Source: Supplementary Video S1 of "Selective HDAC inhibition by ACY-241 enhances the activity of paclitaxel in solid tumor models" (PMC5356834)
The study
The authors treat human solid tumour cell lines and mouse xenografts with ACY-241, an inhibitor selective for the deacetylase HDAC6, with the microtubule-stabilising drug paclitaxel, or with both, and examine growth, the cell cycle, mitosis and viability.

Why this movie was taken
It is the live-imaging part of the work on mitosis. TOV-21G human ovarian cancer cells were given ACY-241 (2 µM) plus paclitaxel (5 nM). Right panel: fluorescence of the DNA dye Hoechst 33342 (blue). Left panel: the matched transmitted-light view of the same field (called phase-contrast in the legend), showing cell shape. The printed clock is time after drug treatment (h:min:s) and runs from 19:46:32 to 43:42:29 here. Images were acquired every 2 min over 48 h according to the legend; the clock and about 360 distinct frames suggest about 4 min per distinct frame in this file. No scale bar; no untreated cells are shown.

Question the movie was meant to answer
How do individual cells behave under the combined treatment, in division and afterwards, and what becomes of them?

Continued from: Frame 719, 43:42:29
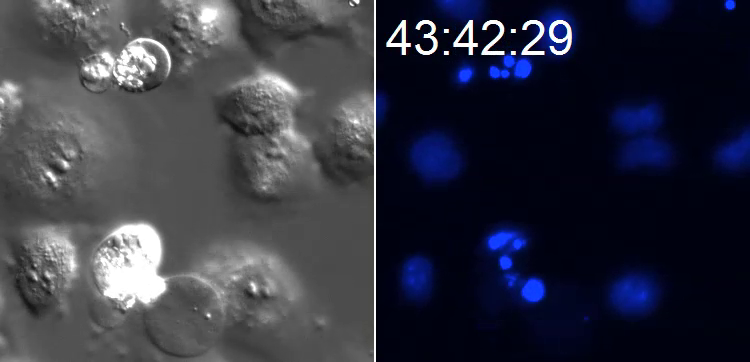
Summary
TOV-21G cells need dynamic microtubules to attach and align chromosomes. Under ACY-241 plus paclitaxel, two cells clearly entered mitosis in view and both were delayed. The first rounded up by 20:26, separated its chromosomes into three sets at 22:58 and cleaved into three lobes by 23:06; two lobes then merged, leaving a one-set and a two-set daughter. The second condensed its chromosomes by 21:58, formed only a transient plate with stranded clusters, and cleaved into three lobes by 26:10, two of which merged. Three-way anaphase is seen directly in the first and is likely in the second; the spindle poles and checkpoint are unlabelled.

The daughters re-spread with unequal or misshapen nuclei. The first pair died separately, the two-set daughter from about 30:30 and the other from 34:14. The second pair merged into one cell by 33:34, probably because abscission failed, and that cell died from about 42:46. A neighbour with a two-lobed nucleus, whose origin was not seen, died from 39:22. Contraction, blebbing and chromatin fragmentation make apoptosis the likely route for all four. A flat neighbour probably took up bodies shed by the first corpse. Other cells stayed attached, remodelling and sometimes migrating, to the end at 43:42, some with misshapen nuclei.

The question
The movie answers this partly. At the level of single cells it is clear: cells can enter mitosis, are delayed for about 2.5-4 h, divide in more than two directions, partly fail cytokinesis, return to interphase and die hours later. The delay and faulty divisions show at 20:26-27:50, the first death at 30:30-31:34, its sister's at 34:14-35:14, the merger at 33:22-33:34 and the merged cell's death at 42:46-43:42. Both pairs of daughters can be followed from cleavage, and no descendant of either mitosis survives.

Only two mitoses were followed, the first 19 h are missing, and no untreated or single-drug cells are shown. The movie therefore cannot show how common these fates are, whether the drugs cooperate, or that missegregation caused death.

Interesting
1. Both divisions lost a furrow early, and in the second the two daughters also merged about 7 h after cleavage (33:34). Tripolar divisions in MCF10A cells often end as two daughters through partial cytokinesis failure [PMC10602348]. The late merger may reflect a persistent bridge kept open by chromatin or altered microtubules. Confidence in it is moderate, since overlap was judged from outlines. Labelled membrane, midbody and a photoactivated cytoplasmic marker would test it.

2. The daughter with two chromosome sets died 3.5-4 h before its one-set sister, while the merged pair lasted nearly 17 h after cleavage. Elsewhere, death correlates with net DNA loss and often comes more than 24 h after division [PMC10602348], so the order here is not what DNA loss alone predicts. The timing is well supported, but the cause is speculative and the sample tiny. Lineage tracking of many cells with histone and caspase reporters, followed by single-cell sequencing of sisters, would test it.

3. Whole corpses were not visibly engulfed and swelled into clear blisters, about 3 h after first contraction in the third, while compact chromatin remained; only shed bodies seem to have been taken up by a neighbour. The swelling resembles secondary necrosis, which caspase-3 can drive through gasdermin E [PMC5216131], although it can also occur without it [PMC12697764]. The swelling is clear and the mechanism a guess. Propidium iodide, LDH release and gasdermin E knockout would test the lysis, and an acid-sensitive label on dying cells would test the uptake.

